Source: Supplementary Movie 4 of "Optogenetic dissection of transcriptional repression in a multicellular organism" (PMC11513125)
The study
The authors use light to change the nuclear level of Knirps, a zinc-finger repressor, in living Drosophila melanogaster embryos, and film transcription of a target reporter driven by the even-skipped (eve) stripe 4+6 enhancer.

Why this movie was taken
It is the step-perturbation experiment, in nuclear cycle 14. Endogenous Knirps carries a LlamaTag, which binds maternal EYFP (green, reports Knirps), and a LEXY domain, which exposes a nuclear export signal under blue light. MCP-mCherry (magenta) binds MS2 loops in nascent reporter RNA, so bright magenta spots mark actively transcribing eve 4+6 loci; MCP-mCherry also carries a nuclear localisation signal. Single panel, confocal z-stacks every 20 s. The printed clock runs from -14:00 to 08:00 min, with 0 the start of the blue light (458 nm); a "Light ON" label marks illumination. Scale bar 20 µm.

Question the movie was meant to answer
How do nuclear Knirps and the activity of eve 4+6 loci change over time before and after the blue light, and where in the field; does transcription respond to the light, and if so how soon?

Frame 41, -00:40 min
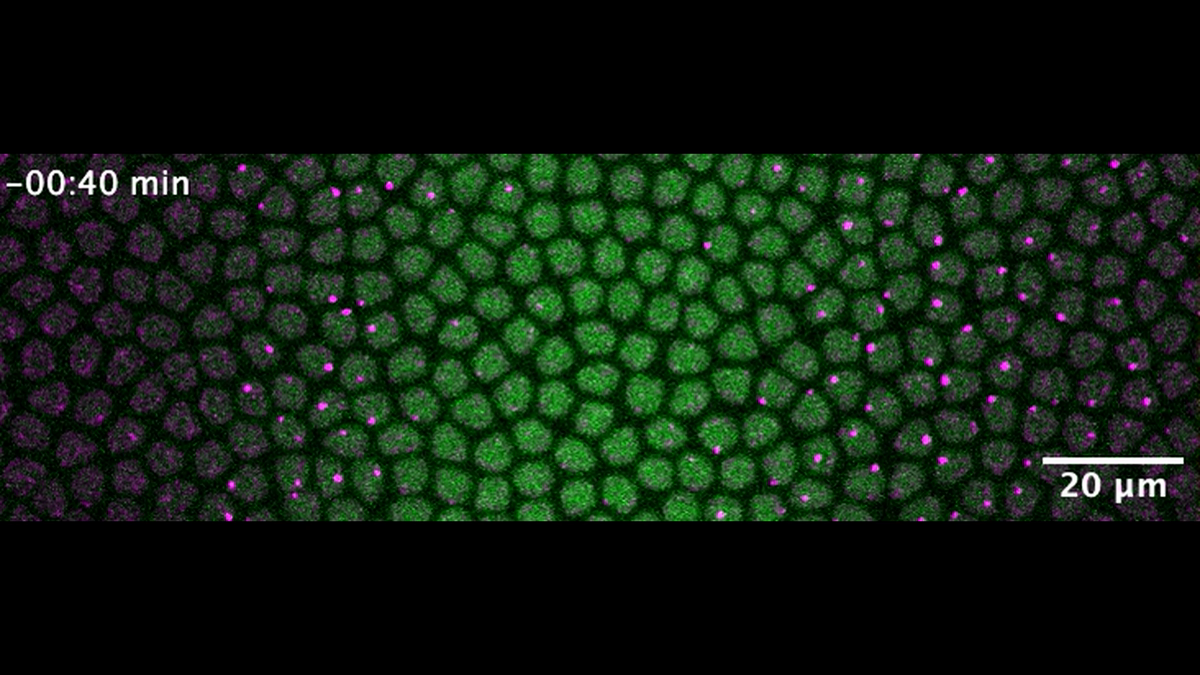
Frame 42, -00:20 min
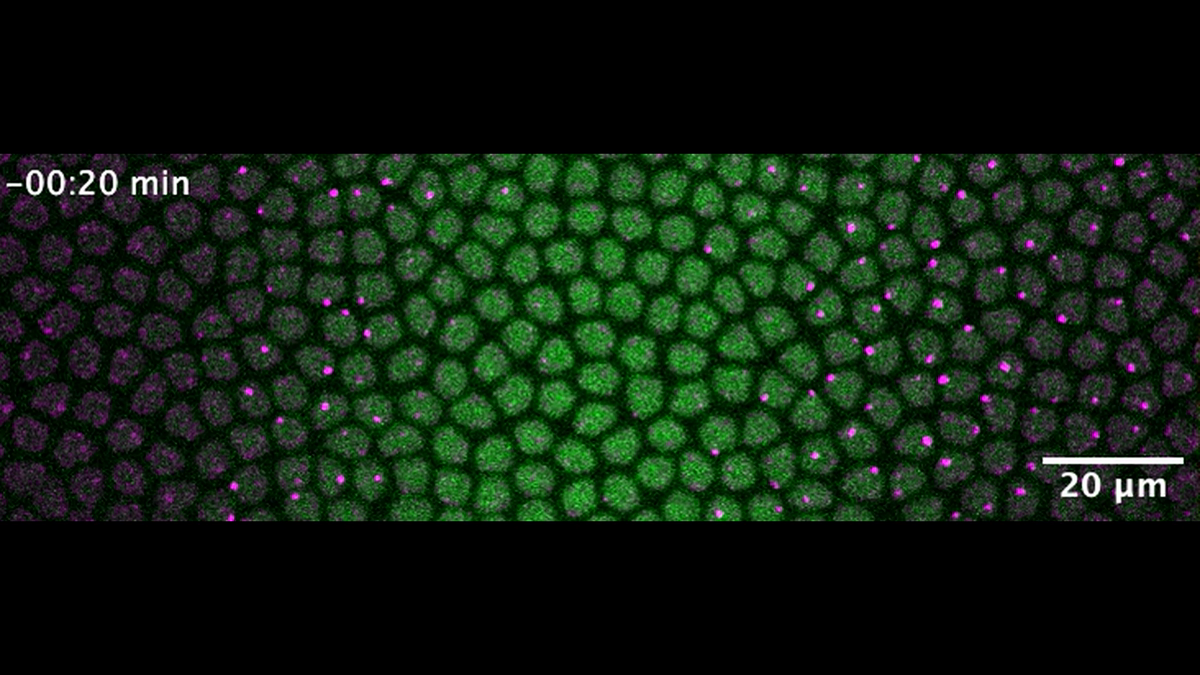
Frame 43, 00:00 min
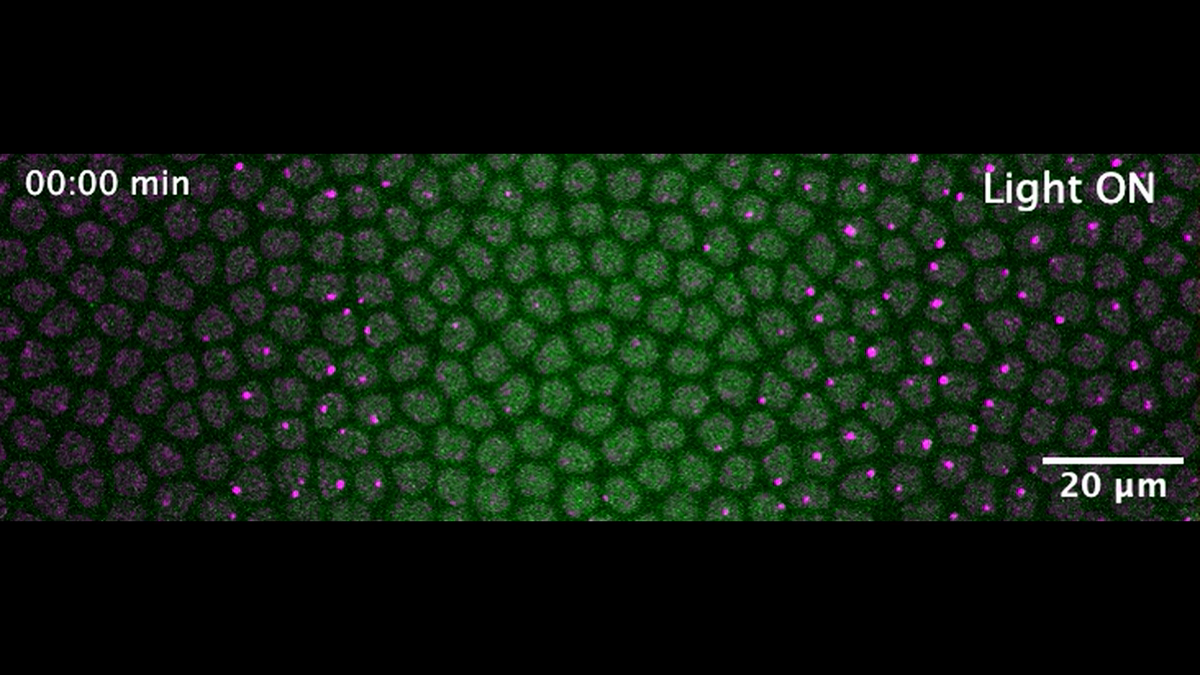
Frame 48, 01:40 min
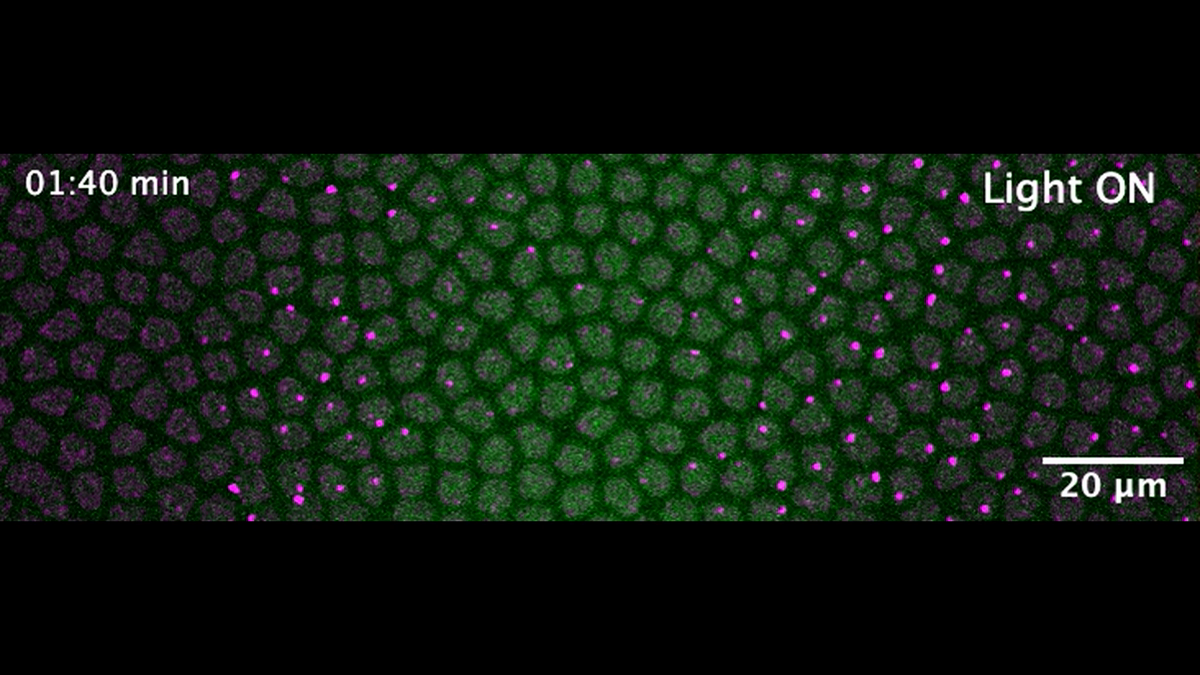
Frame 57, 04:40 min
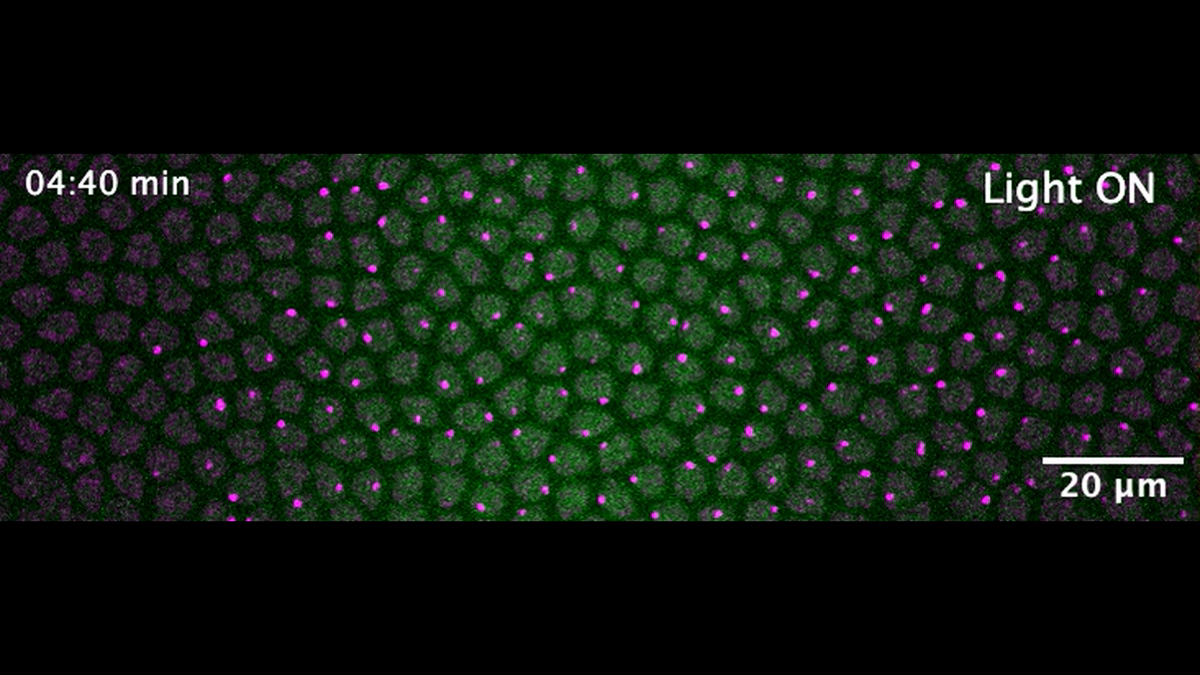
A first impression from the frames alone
The Knirps-poor flank also gains active loci after the light, including loci that had been dark for minutes. Seen: in the close-up flank, clear MCP-mCherry spots thin out through the dark period. From about 01:40 to 04:00, several dark or faint nuclei gain spots. One central nucleus of the close-up brightens from a faint speck between 00:00 and 02:20. One inner nucleus stays without a clear spot from about -06:00 until 03:20, then turns on at about 04:00 and stays bright. The notes describe this flank mainly as steadily active. Inference: even weak nuclear Knirps may partly repress here, so export would release a graded tail beyond the visible band. A direct light effect or bursting would give the same picture, and this gain slightly weakens the argument that the response is restricted to the band.

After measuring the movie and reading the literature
Flank spots flicker; no clear light-locked gain
In one embryo, 8 of 35 nuclei in the low-Knirps flank gained activity and 5 lost it after the light, much as in the dark minutes before, so most of this looks like ordinary flickering and stripe reshaping, with an unproven hint (3 of 17 nuclei) of release nearest the band.

The deciding controls (an illuminated embryo without LEXY, and more step embryos) are not among the movies, so the cause of the flank's gains is untested. What follows is one embryo.

Loci beyond the Knirps band do switch on after the light. A nucleus about 49 µm behind the Knirps peak is dark from roughly -9 min, lights between 3.3 and 4 min and stays bright; another grows from a speck to a bright spot by 2 min. Spots in this flank also thin out in the dark (0.87 to 0.60). The first reader saw this correctly.

Whether the flank as a whole responds is a separate matter. Across the light 8 of 35 flank nuclei gain activity and 5 lose it; across an earlier, wholly dark interval 6 gain and 1 loses. The average change is +0.07 [-0.10, 0.24] at light and +0.10 [-0.02, 0.23] in the dark. The off-to-on rate goes from 14/193 to 15/155 off-frames (p=0.44), while the same measurement finds the band response easily (3/269 to 19/253, p=0.0003). Nuclei that lost more green did not gain more activity (Spearman 0.14, p=0.42). Farthest out, 5 gained and 5 lost of 18. So no light-locked flank gain is shown, though the intervals leave room for a small one.

The evidence against this reading sits next to the band. At 40-55 µm, 3 of 17 nuclei gain and none is lost, better than in either dark interval; the change is +0.16 [0.00, 0.35], but the on-rate test gives p=0.087 and is not significant at any threshold tried. None of the three gainers stayed below threshold for the roughly one minute the paper gives for reactivation. The paper's own figures pull both ways: nearly all loci are on below 4 au, yet modelled burst frequency already falls between 3 and 4 au. Unlit Movie 1 is a weak control: its dark flank loci light up too (1/8 or 4/9, by age chosen), but its flank drifts down, not up.

The paper plots release only out to +6% of embryo length and cautions against extending it, naming Hunchback. Random switching and edge turnover in eve stripes without light are published (PMC7864633). Ordinary bursting and stripe reshaping remain the likeliest account, about 70%; weak release beside the band remains possible and does not disturb the paper's main result.

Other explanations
1) Weak repression by the Knirps tail, released by export, in the 40-55 µm zone: about 20% as a real contribution. For: 3 of 17 gained, 0 lost; green 68 to 50; burst frequency in Fig. 4F starts falling from about 3 au, half-maximal near 3.8 au, and I estimate 2.5-3.5 au here (display assumed linear). Against: Supplementary Fig. 5 shows nearly all loci on below 4 au; no gain with green lost; 2 of the 3 gainers first cross threshold by 0.3 and 0.7 min and the third is already above it at 0, whereas the paper's loci begin at about 1 min; the rate test is not significant at any of four thresholds and nothing is corrected for many bins.

2) Direct effect of 458 nm light on transcription or detection: about 5%. Against: 5 gained and 5 lost of 18 beyond 55 µm, 0 of 19 far-anterior nuclei lit, steady spot brightness. Not excluded without a LEXY-free lit embryo.

3) Hunchback reshaping the posterior edge of stripe 6: could explain the outer dip and pre-light recovery; untested here, named by the authors for that edge.

4) Focus, tracking or threshold error: about 5%. Nuclear red was steady or slightly rising through the dip; four thresholds agree.

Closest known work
Nearest opened: PMC7864633 (passages): live whole-eve locus, no light step. Nuclei alternate stochastically between ON and OFF, and enter at the anterior edge and go quiescent at the posterior edge of stripes. Same kind of turnover; differs in reporter and in having no Knirps perturbation.

PMC11513125 (source, opened): release by export shown to +6%. What is left as new is only the 40-55 µm hint, 3 of 17 nuclei, unproven.

PMC8387026 (passages): improved LEXY in fly embryos; the returned passages concern the export tool and Twist, with no eve or Knirps test.

PMC11993255 (passages): Dorsal export with MS2 readout; related method, different factor.

PMC10948998 (abstract only, not opened): Kruppel dosage alters eve dynamics including stripe 4; no light step.

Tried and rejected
- A low spot threshold picked up nuclear speckle; replaced by 80-140.
- My first filing said the Knirps level here is below the repressive range. Fig. 4F weakens that, so the interpretation is now "cannot tell" instead of "not supported".
- My first filing also misstated window overlap: the on-fraction change windows at pseudo-zeros -4, -3 and -2 run to about +0.7, +1.7 and +2.7 min, so they include lit frames. A wholly dark comparison was run instead.
- 7/9 dark loci lit in Movie 4 against 1/8 in Movie 1 (p=0.015) is not robust: 4/9 at 26 min gives p=0.33.
- Binning by pre-light green instead of distance: green 60-75, change 0.00 [-0.13, 0.13], n=10; green 75-95, +0.12 [-0.02, 0.28], n=16 (threshold 90); the latter reaches +0.17 [0.01, 0.34] at threshold 110.
- Anterior flank: its rise starts before light, and unlit Movie 1 also rises there.

